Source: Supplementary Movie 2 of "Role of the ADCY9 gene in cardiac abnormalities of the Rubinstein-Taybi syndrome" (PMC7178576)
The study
The authors describe a newborn with Rubinstein-Taybi syndrome who carries a small 16p13.3 deletion covering TRAP1, CREBBP and ADCY9. To study what ADCY9 does, they lower its zebrafish counterpart, adcy9, by injecting one-cell embryos with 4 ng of a splice-blocking morpholino (adcy9-e3i3-MO). Controls get 4 ng of a standard control morpholino.

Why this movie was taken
It lets living control and knockdown fish be compared, including the heartbeat, from the side. A companion movie gives the ventral view. Two panels side by side: left, labelled control-MO; right, labelled adcy9-MO. The images look like plain transmitted light with no fluorescent marker; dark patches are natural pigment. Head is to the left in both panels. The age is not stated for the movie; the matching still figure is at 3 days post-fertilization. Frame interval, playback speed and scale are not given, and no clock or scale bar is visible in the frames supplied.

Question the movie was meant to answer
Do the form and beating of the heart differ between control and adcy9 knockdown fish, and if so, how?

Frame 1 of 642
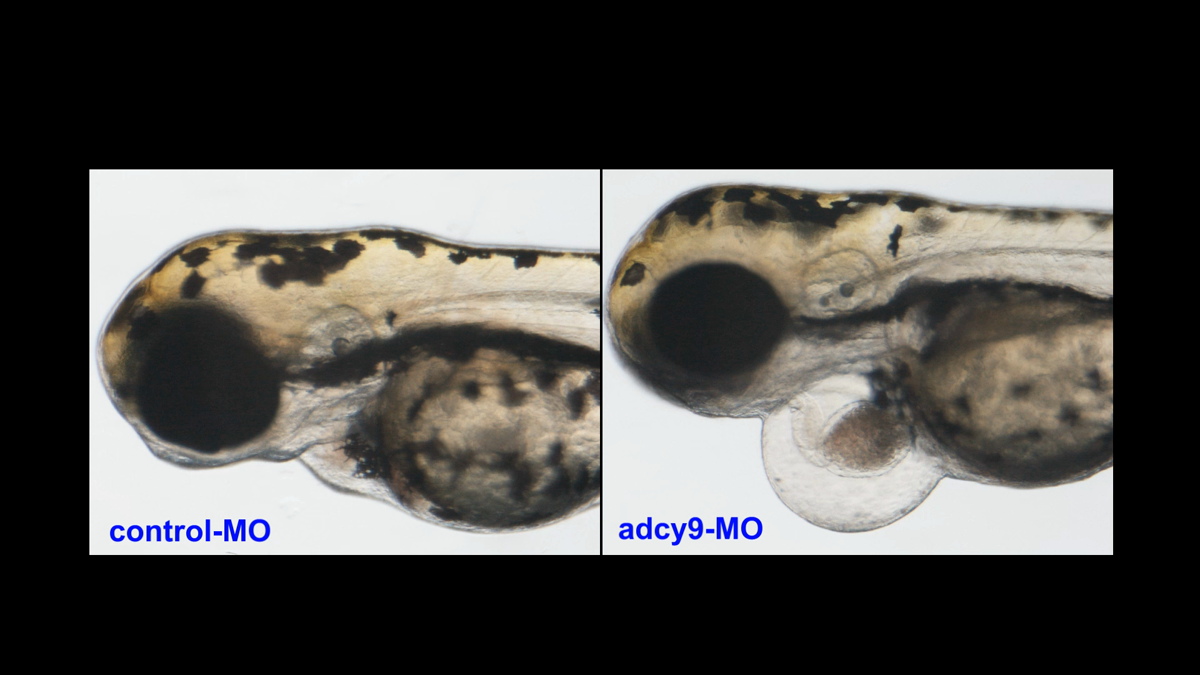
The system is the embryonic zebrafish heart, a muscular tube divided into two chambers inside a fluid-filled pericardial sac. Blood normally returns over the yolk into the thin-walled atrium, crosses the atrioventricular canal into the thicker ventricle, and leaves toward the pharyngeal arches. During looping, the chambers come to lie side by side, so they overlap in lateral view. Adcy9 is a membrane adenylyl cyclase that makes cAMP, a messenger that can tune beat rate and contractile force through PKA; the knockdown tests whether heart form and pumping need it.

The control heart sits compactly between jaw and yolk in a shallow pericardial space. In the knockdown fish, clear fluid has ballooned the pericardium, a marked oedema. Haemoglobin-rich blood fills a rounded chamber against the yolk, by position the atrium, while a narrow, pale chamber arches forward, probably the ventricle and outflow tract. This drawn-out arrangement suggests incomplete looping, and the uneven filling suggests blood is backing up at the inflow. The eye, pigment and ear with its otoliths have formed, arguing against wholesale developmental failure. Weak pumping could cause the oedema, but fluid pressure could also stretch the heart, and one frame cannot show the beat.

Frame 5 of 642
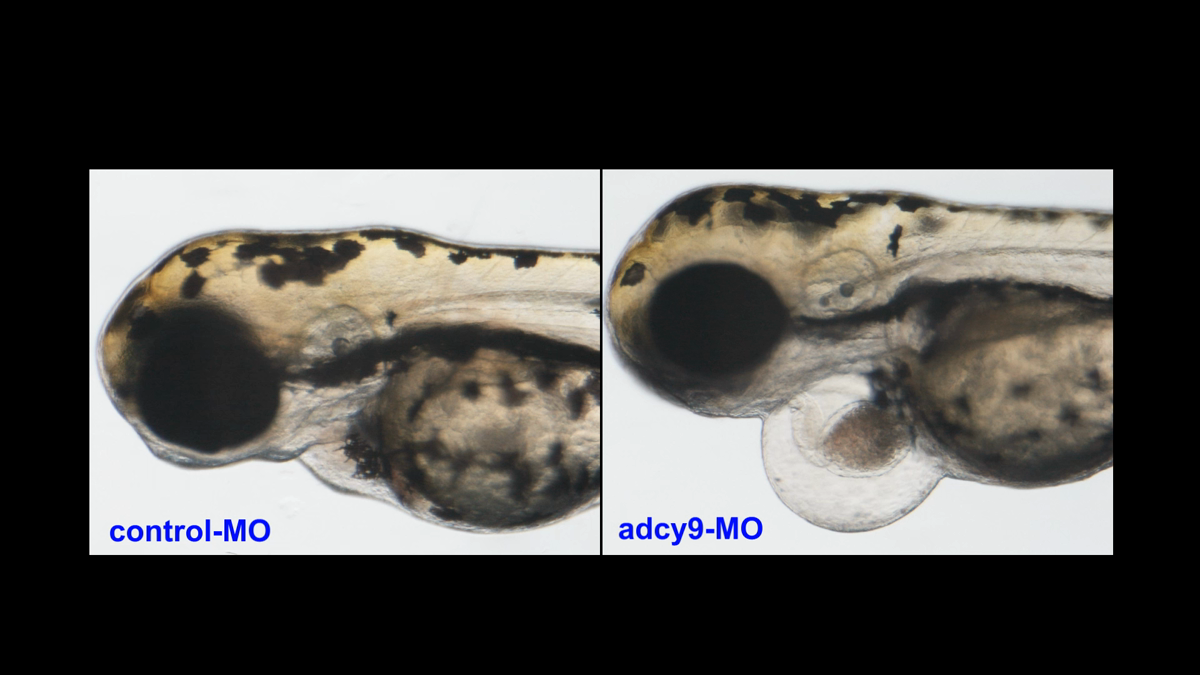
The control heart is partway through a beat: blood leaves the ventral chamber just ahead of the pigment patch while a second, more dorsal chamber behind the jaw takes on the tint of blood. By position the ventral chamber is probably the ventricle, in contraction, and the dorsal one the atrium, filling. Compact looping therefore does not hide them completely, because blood shifting between them marks each chamber's phase. Blood also tints the front edge of the yolk, the normal return path to the atrium.

The knockdown heart cannot be judged over these frames. Its atrium keeps its rounded load of blood and its ventricle stays pale, but this panel repeats one image from frame 1 to frame 5, so the stillness reports neither a pause nor weak contraction. It shows only a moment when the atrium is full and the ventricle nearly empty. At 2–3 beats per second, typical of healthy larvae (120–180 per minute; PMC8533103), a few video frames could in any case be only a fraction of a cycle.

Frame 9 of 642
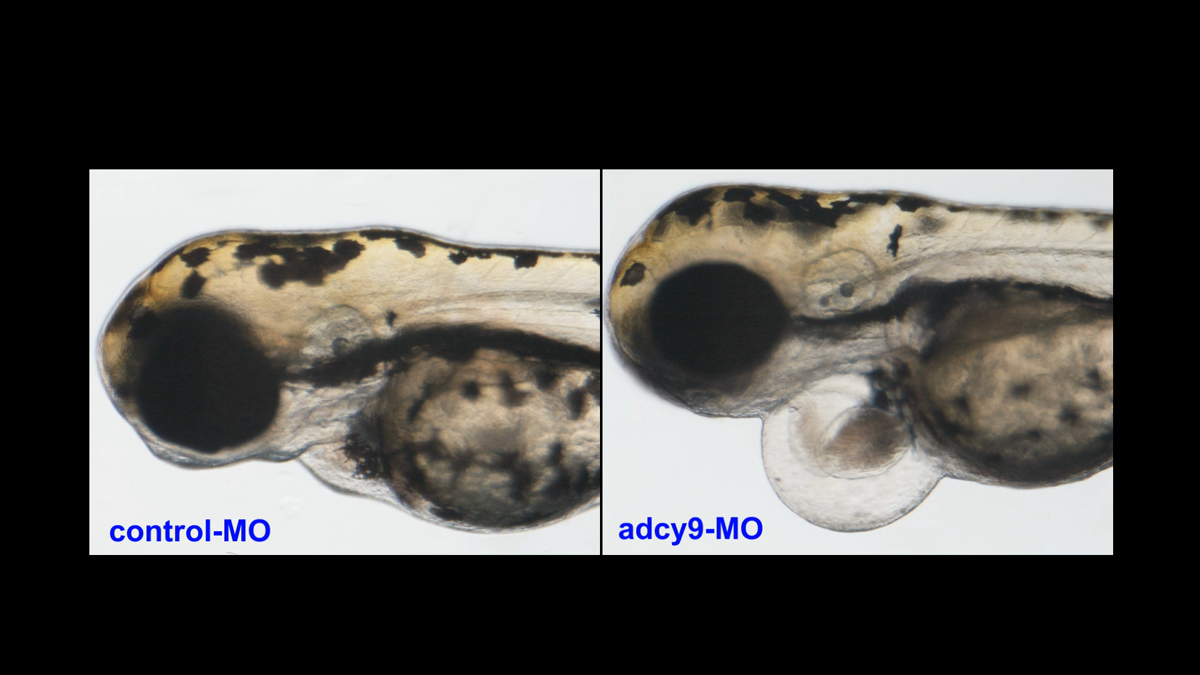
The knockdown heart is beating: its atrium contracts, sends blood into the ventricle and begins to refill, all within four frames. The atrium's rear, upper wall draws in first and flattens the chamber, consistent with a wave starting at the inflow, where the pacemaker lies in zebrafish. The pale ventricle then takes on the tint of blood, which by now extends along much of its length, while the atrium has rounded up again with its blood cells smeared into streaks by fast flow.

Conduction, atrial contraction and an open atrioventricular canal therefore persist despite the knockdown. The atrium keeps much of its blood even when squeezed, so emptying looks incomplete, though the tightest moment may fall between frames. Refilling is probably venous, but some backflow through the canal is possible. Ventricular ejection is not yet visible.

The control heart exchanges blood the other way round from the last interval: its dorsal chamber, probably the atrium, empties while the ventral one, probably the ventricle, fills. Both hearts are thus loading the ventricle, but less than one cycle gives no rate.

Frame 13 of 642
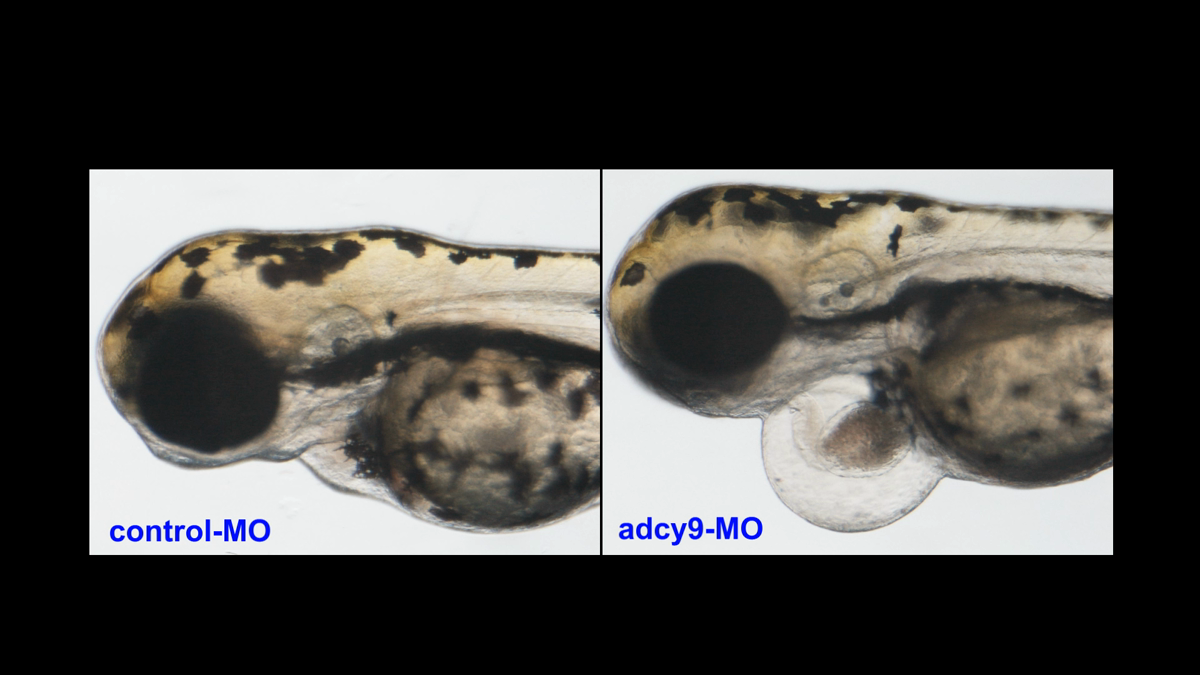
The knockdown ventricle now contracts and empties, completing the atrium-then-ventricle sequence begun in the last interval. Its front wall draws back, and the blood that tinted much of its length fades to a faint column. The order fits conduction slowed at the atrioventricular canal, which normally gives the ventricle time to fill. The change is abrupt after little motion, but repeated video frames could cause that, so it does not give contraction speed.

Meanwhile the atrium fills further with dense blood. Its streaks give way to distinct grains, so flow inside it has slowed, as expected in late filling. Venous return probably supplies most of this blood, but leakage back through the canal would look similar; neither forward ejection nor backflow is directly visible. The small ventricular load beside a full atrium suggests low stroke volume, while the oedema persists.

The control heart also ejects: its ventral chamber, probably the ventricle, loses its blood tint while the dorsal one fills. Its chambers trade blood in clear alternation, but how much leaves the heart cannot be measured.

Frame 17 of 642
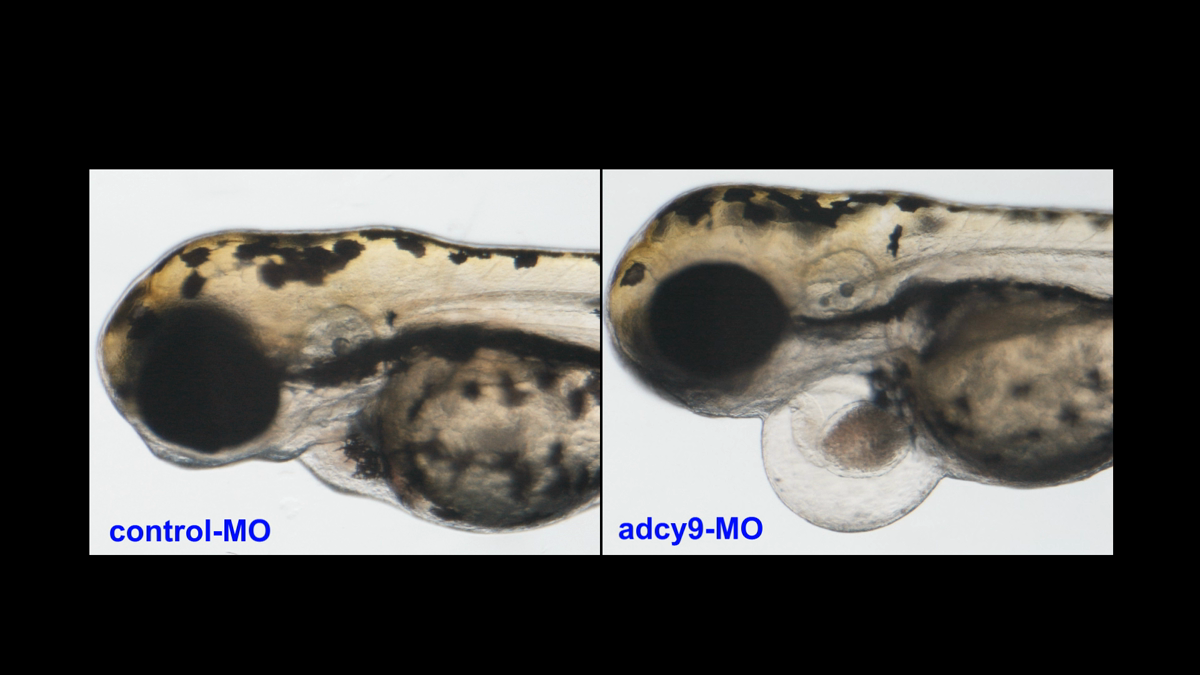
The knockdown heart is in its resting phase: the ventricle stays almost empty and the atrium stays full. The ventricle had shed nearly all its blood already, and only a last trace fades from the thin column between the atrioventricular end and the outflow. This ventricle can therefore expel the little it receives, which points toward poor filling rather than simple failure to squeeze. Some of that blood may have leaked back into the atrium, however, since no cells can be followed through the outflow.

The atrium remains rounded and packed with grainy, slow-moving blood, so it is probably at or near full relaxation, awaiting the next pacemaker impulse. The contrast between a loaded atrium and an empty ventricle fits blood held up at the inflow side, though lateral overlap could hide some of the canal.

The control heart does not rest in the same way: blood begins to leave its dorsal chamber, probably the atrium, and to return to the ventral one, so the next filling of the probable ventricle is under way within its compact space.

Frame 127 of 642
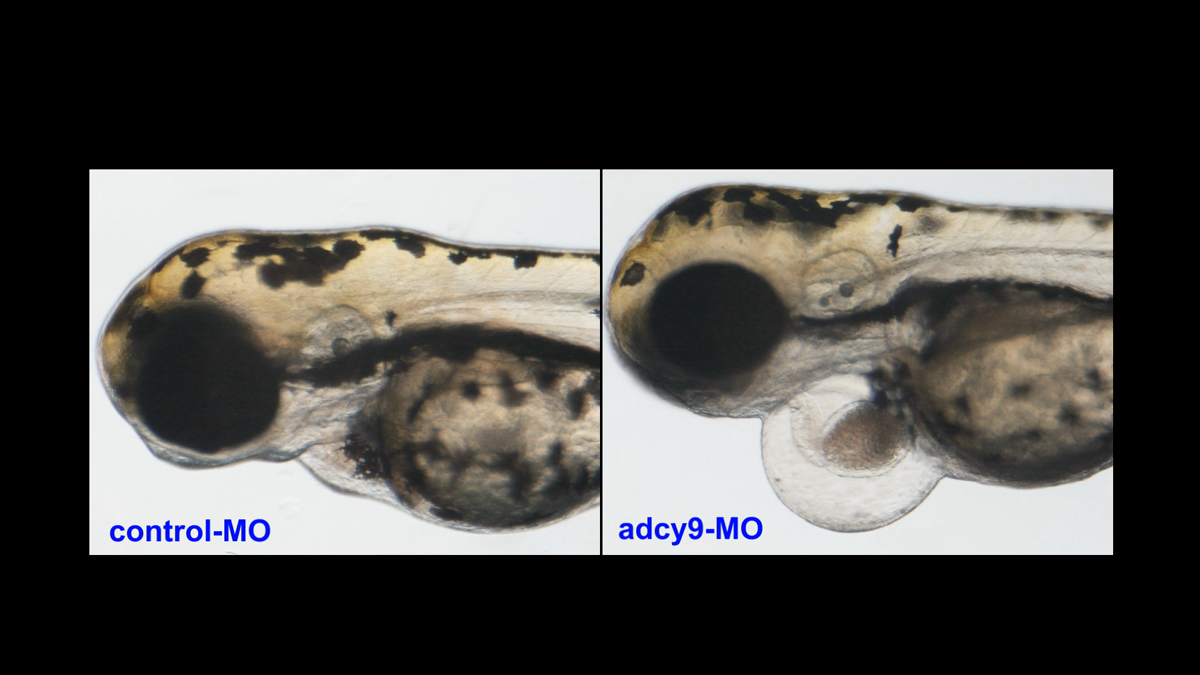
The knockdown heart is holding a steady, repeating rhythm, but it beats less often than the control. Over several beats its atrium contracts first, the ventricle fills and then clears, and both chambers pause, with the atrium full and the ventricle nearly colourless. One beat takes about 15.5 frames. In the control, blood alternates between the ventral and dorsal chambers about every 12 frames. Impulse generation and atrium-to-ventricle conduction therefore look regular but slow in the knockdown fish, provided both panels play at the same speed. Without a timebase, neither period gives a true heart rate.

The knockdown atrium is no larger and the oedema no deeper, so blood entering the atrium is on average balanced by blood leaving it, either forward or back into the veins. Atrial refilling, marked by streaming red cells, begins while blood still tints the ventricle. This favours venous return as the early source, although leakage through the atrioventricular canal could add to it as the ventricle contracts. The repeated small ventricular load strengthens the case for low stroke volume.

The control heart keeps its compact form and shallow pericardial space.

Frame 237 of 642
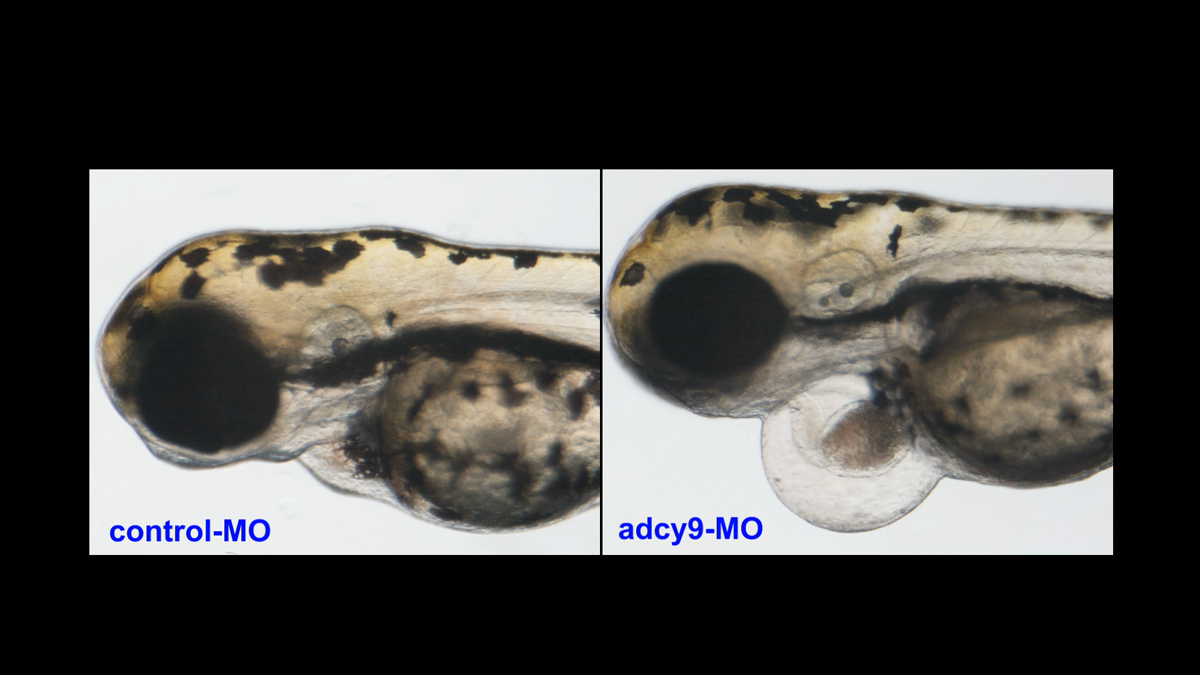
The knockdown heart is still repeating the same regular beat, with no visible sign of recovery or worsening. About seven cycles later, the atrium again rests full beside a nearly colourless ventricle, and the oedema and drawn-out chamber arrangement are unchanged.

Atrial contraction is brief and can be deep: the roof and front wall collapse inward, and a stream of blood links the atrium to the widened ventricle. Dense blood remains at the inflow end, either because it was never expelled or because venous refilling has already begun there. Within about four frames the atrium is full again and the ventricle is already paler; the rest of its blood then fades more gradually. This rapid exchange fits ejection with brisk venous return, but backflow through the atrioventricular canal would look much the same.

The control keeps its compact heart and shallow pericardial space and completes about nine beats in the time the knockdown heart completes seven, so differences in both form and rate persist; output still cannot be compared.

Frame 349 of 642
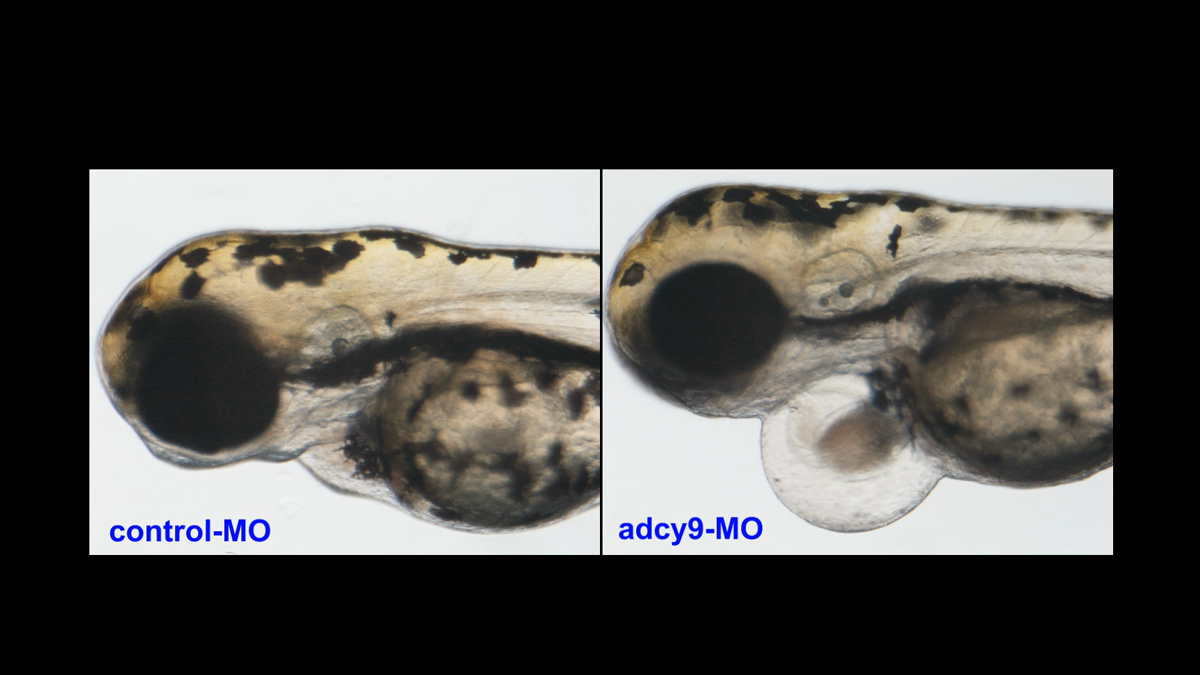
The knockdown heart is still pumping in the same atrium-then-ventricle order, and its state has not visibly changed. The atrium is just starting another contraction: its wall and red cells smear together while the pigment cells beside it stay sharp, and the ventricle is still almost colourless. In the previous beat the atrium collapsed and streamed blood forward, then refilled while the ventricle was still tinted, and sat full as the ventricle paled.

Pacemaking and conduction hold up over many beats, which makes an intermittent or failing rhythm an unlikely cause of the oedema. Abnormal heart form and low forward output explain it better, and the slow beat would lower output further; valve leakage or leaky vessels could also contribute.

Over this interval a knockdown beat lasts about 15.7 frames and a control beat about 11.7. Each image is held for about four frames, giving only about four moments per knockdown beat and three per control beat, so short phases may be missed. A slower beat is what reduced Adcy9 might do to the pacemaker: mice lacking Adcy9 have a mildly slow heart (PMC5514062). Poor filling or delayed development could slow it too.

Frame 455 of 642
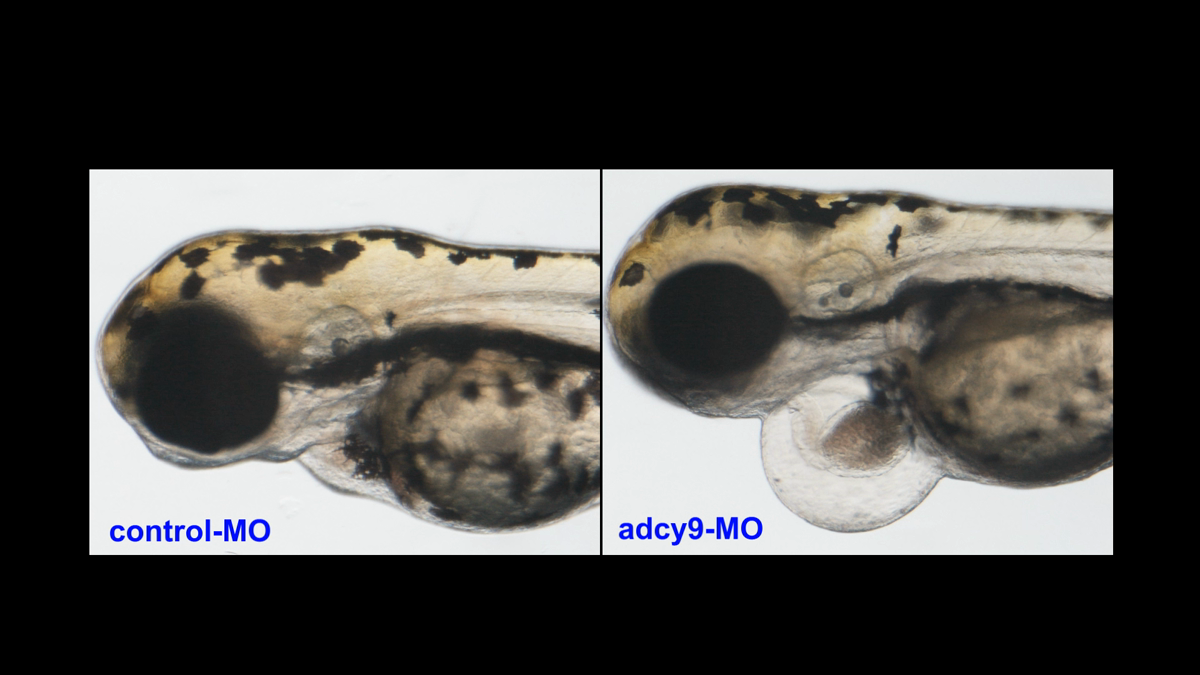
The knockdown heart keeps the same regular atrium-to-ventricle beat and still shows neither recovery nor decline: the oedema and stretched chamber arrangement are unchanged. At this moment the atrium is relaxed and packed with grainy, slow-moving blood, having just collapsed, streamed blood into the ventricle and refilled.

The ventricle holds only a pale trace of blood beside the full atrium, close to the level it reaches at rest in every beat. It is therefore probably in late ejection, and no growing residue suggests a ventricle that is losing its ability to empty.

The relaxed atrium now shows its wall clearly, with a transparent rim between the wall and the red cells. That rim could be plasma or swollen cardiac jelly, the matrix between muscle and endocardium; persistent jelly would suggest delayed maturation, but transmitted light cannot distinguish them.

The control retains its compact heart and shallow pericardial space, and its chambers still alternate about every 11.6 frames against about 15.3 for a knockdown beat. The differences in form and rate are therefore both stable.

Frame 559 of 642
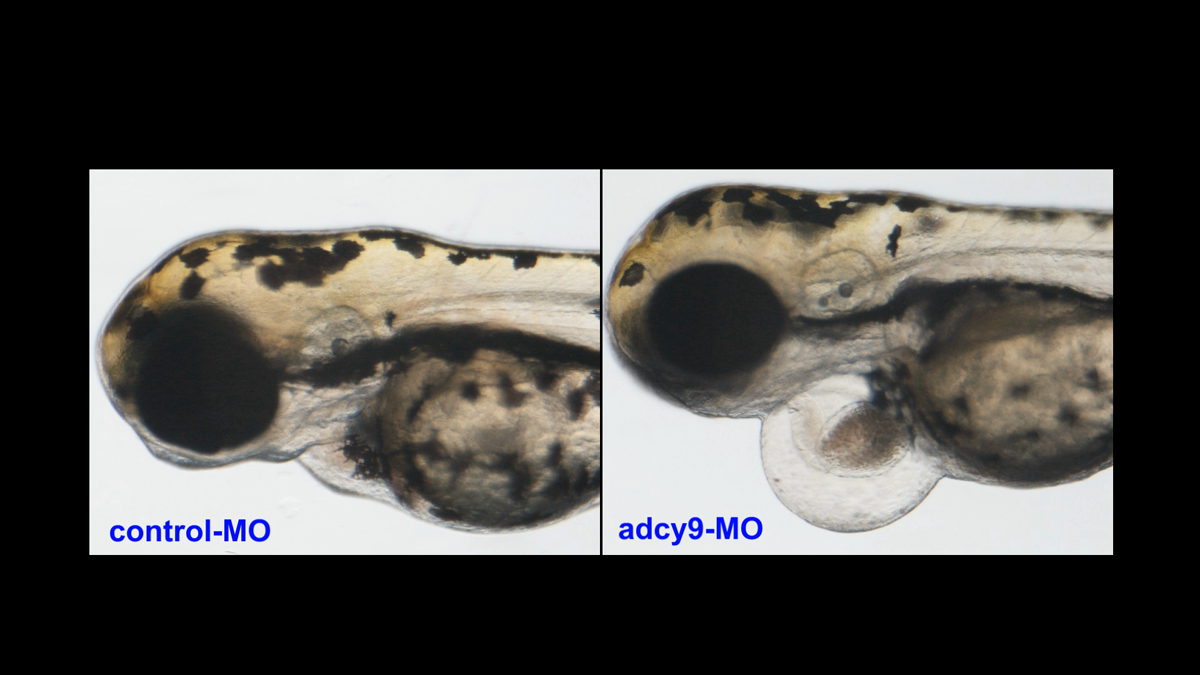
The knockdown heart keeps pumping in the same order, and neither its form nor its fluid-swollen pericardium has visibly changed over roughly seven more beats. This stability points to a persistent structural and filling problem rather than a pump failing during the recording.

One beat shows how atrial contraction moves blood: the roof caves in near the inflow while red cells still bulge against the atrioventricular end, then the ventricle fills. This supports a wave spreading from the inflow pacemaker. The atrium is already refilling in streaks while the ventricle holds blood, and reaches its packed, grainy state as the ventricle pales. Ventricular contraction therefore overlaps late atrial filling, as in normal hearts, but a leaking canal could contribute to it.

The clear rim inside the relaxed atrial roof stays nearly constant in width as the chamber goes from early filling to rest, and wall and red cells move outward together. A fixed layer such as cardiac jelly would do this, but cell-poor plasma along the wall could look the same.

The control remains compact and still beats faster, about every 11.7 frames against about 15.5.

